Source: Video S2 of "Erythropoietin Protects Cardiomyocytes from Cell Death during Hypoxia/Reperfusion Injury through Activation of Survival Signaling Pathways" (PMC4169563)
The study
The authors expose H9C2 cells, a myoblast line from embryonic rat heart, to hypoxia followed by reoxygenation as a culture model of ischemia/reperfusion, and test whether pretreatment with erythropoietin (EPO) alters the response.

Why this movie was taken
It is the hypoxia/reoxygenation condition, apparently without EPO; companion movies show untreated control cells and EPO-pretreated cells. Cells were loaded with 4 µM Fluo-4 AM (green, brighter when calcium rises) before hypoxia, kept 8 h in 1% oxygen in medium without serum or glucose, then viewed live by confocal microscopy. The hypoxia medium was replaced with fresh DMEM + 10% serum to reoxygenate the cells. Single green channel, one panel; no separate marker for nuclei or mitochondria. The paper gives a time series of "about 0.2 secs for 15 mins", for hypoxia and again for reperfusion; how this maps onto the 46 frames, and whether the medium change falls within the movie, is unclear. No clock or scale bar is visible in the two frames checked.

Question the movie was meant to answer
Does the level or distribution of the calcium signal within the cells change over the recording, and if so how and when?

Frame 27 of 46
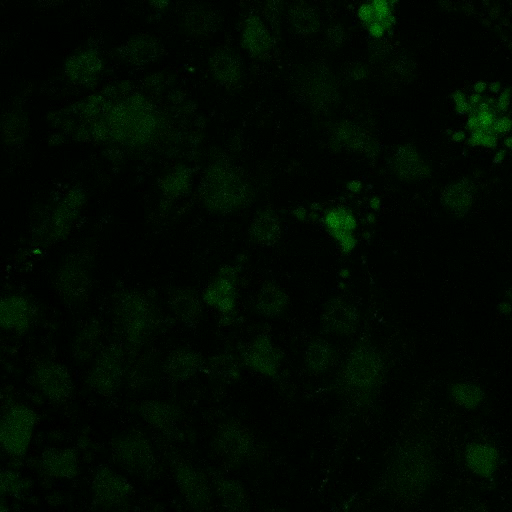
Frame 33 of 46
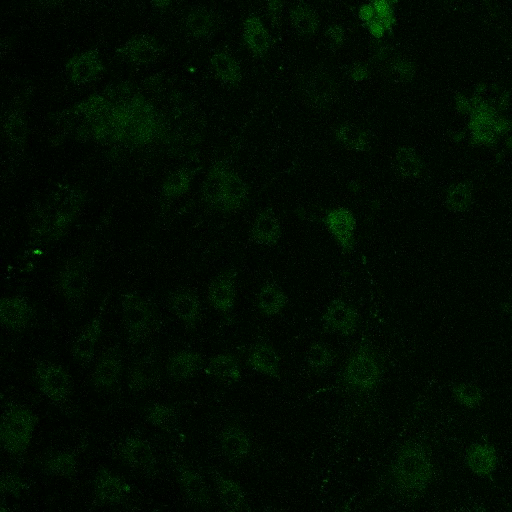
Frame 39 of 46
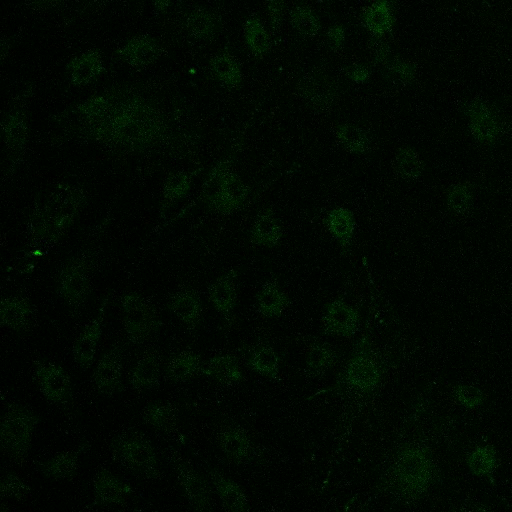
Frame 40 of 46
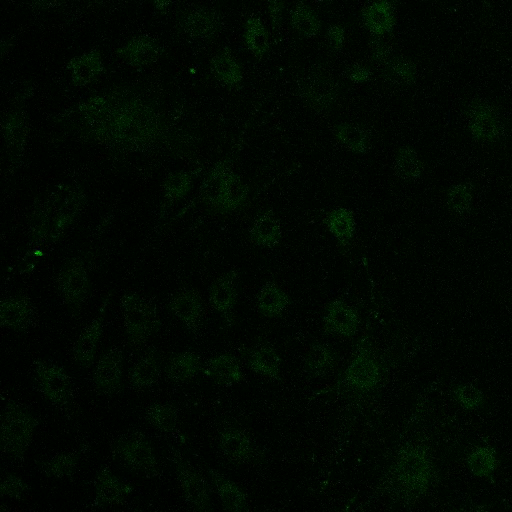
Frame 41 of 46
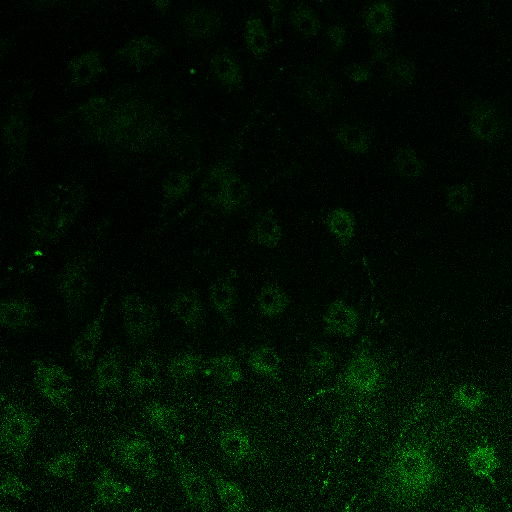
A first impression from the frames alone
Individual cells lose soluble dye at staggered times, without a visible flash. Seen: most cells have a hollow nucleus by about frames 25-30, but a few stay bright and then fade one after another over several frames each. Neighbours differ, and no bright flash precedes the loss. Established: torn membranes exposed to millimolar calcium should brighten Fluo-4 before it escapes. Inference: loss looks like a cell-by-cell switch in permeability or export rather than bleaching. Several late cells border open space and carry large, distinct blebs, so edge position or bleb size may predict retention, though other edge cells fade early.

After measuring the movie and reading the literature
Dying cells lose their dye one by one
In one movie of low-oxygen-injured heart-derived cells, 37 measured cells lost their soluble green calcium dye signal at different times, each cell's blisters tending to fade with its body; a leaking outer membrane is the likeliest reason but was not tested.

The cause cannot be tested in this movie: there is no impermeant dye, calcium-insensitive dye or z-stack. What follows is about when the signal fades.

After reoxygenation the cells blister across the field by frame 11 and then go dark. They do not go dark together. A nucleus-to-ring ratio, which largely cancels gain, crosses its threshold between frames 22 and 37 in 37 cells: 4 by frame 24, 18 at frames 25-29, and 15 later. Only two, the gap and beaded cells, are truly late. Of the five places named by the reader, four hold; the lower-right cell is a poor example.

Detector gain changes at frames 25-26 and 29-30, so I tested stable stretches. During frames 14-24 gap, beaded and upper cells fall about 3% per frame against a median near 11%. During frames 30-38 these three and the lower-left cell drop to 0.21-0.34, while the rings of 12 emptied cells remain near 0.93. Bleaching does not explain that easily.

Each cell's blisters tend to share its fate: across 32 cells, bead loss follows own-soma loss (rho 0.84), although beads vary as much within cells as between them. Shared focus change could contribute. In the gap cell the soma lags its distant beads.

Several results weaken the reader's account. Every cell declines gradually; only 11 of 37 clearly steepen at stable settings and 2 do the opposite, so a universal switch is not shown. Acceleration in the late cells overlaps a gain change. Bleb size does not predict timing (rho 0.17, p=0.32), and edge position adds little beyond brightness. No cell of 37 brightens more than 10% in a frame during frames 14-24, but later frames are noisy, frames 9-11 are unusable, and sampling is probably about 20 s.

Loss on this scale appears in neither companion movie: 0 of 59 control spots, and 1 of 104 EPO spots, which is a retracting process.

Membrane leak remains the likeliest cause, about 65%, helped by ethidium staining in Fig 3. A fall in calcium, export, or focus is not excluded. The source's Fig 6 shows start, end and mean only, and blames mitochondrial rupture. Staggered probe loss is already described in cardiomyocytes under a toxin, after a calcium rise. What remains new is the setting and the matched fading of blebs and body, in a single movie: an ordinary example, and a caution that less Fluo-4 light need not mean less calcium.

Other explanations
1. Cytosolic calcium falls, dye retained (about 0.15). FOR: explains no flash and gradual decline. AGAINST: calcium recovery in heavily blebbed cells seems unlikely (inference). Not excluded.
2. Dye export (about 0.07). FOR: gradual decline in all 37 cells. AGAINST: loss absent in both companion movies; some cells accelerate. Not excluded.
3. Focus or change of height (about 0.06). FOR: blebs and flat cells differ in height, and a moving cell would dim beads and soma together, so the 32-cell correlation does not exclude it. AGAINST: sharp residual rings; lateral drift only 2-4 px. No z-stack.
4. Photobleaching as main cause (about 0.03). AGAINST: same-field rates run 0.03-0.16/frame; organelle dye stays at 0.93 while 4 late nuclei fall to 0.21-0.34; control falls 17% in 116 frames. Noise points to detector gain, not laser power, at frames 25-30.
5. Equal decay, late cells only brighter (about 0.04). FOR: crossing time correlates with brightness, rho 0.48. AGAINST: rates differ.
Predictors proposed by the reader: bleb size, rho 0.17, p=0.32, n=37, not supported. Open-space fraction rho 0.43, p=0.008, but 0.19, p=0.25 after brightness; local density rho -0.34, p=0.04; neighbours not alike, p=0.27, n=37.

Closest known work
PMC13705572 (opened, passages), nearest: rat cardiomyocytes with phospholipase A2; 14 cells vary from 1080 to 2630 s to hypercontracture, then lose probe as the membrane fails. Same: staggered single-cell dye loss. Differs: toxin, adult cells, Fura-2, calcium rises first.
PMC10987646 (opened, passages): in ferroptotic macrophages Fluo-8 rises, peaks and rapidly declines, later without Ninj1, which the authors link to longer membrane integrity. Same: calcium-dye loss tied to membrane failure. Differs: trigger and the rise.
PMC7247012 (not opened, abstract): Fluo-type dyes brighten within 1 ms when calcium enters electroporated cells.
PMC12401683 (not opened, abstract): NINJ1 and content release from apoptotic bodies.
Source PMC4169563 (opened).
Left as new: only the setting (reoxygenated H9C2) and the matched fading of blebs and soma without a resolved rise, in one movie.

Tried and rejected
Bleb size as predictor: not supported (rho 0.17, n=37). Edge effect: not independent of brightness. Spatial clustering: not significant. Universal switch: only 11 of 37 steepen at stable settings. Debris as gain reference: one spot grew far more than the gain. Raw brightening as flash: gain steps. EPO spot dropping 126 to 43: cell retraction. Four other EPO spots fluctuate up and down (e.g. 192 to 106), which may be calcium transients or motion; not inspected, so not counted as proof that a flash would be seen. Half-times of gap and beaded beads alone cannot show cell-by-cell timing, since both cells fade together, so the 32-cell test was added.

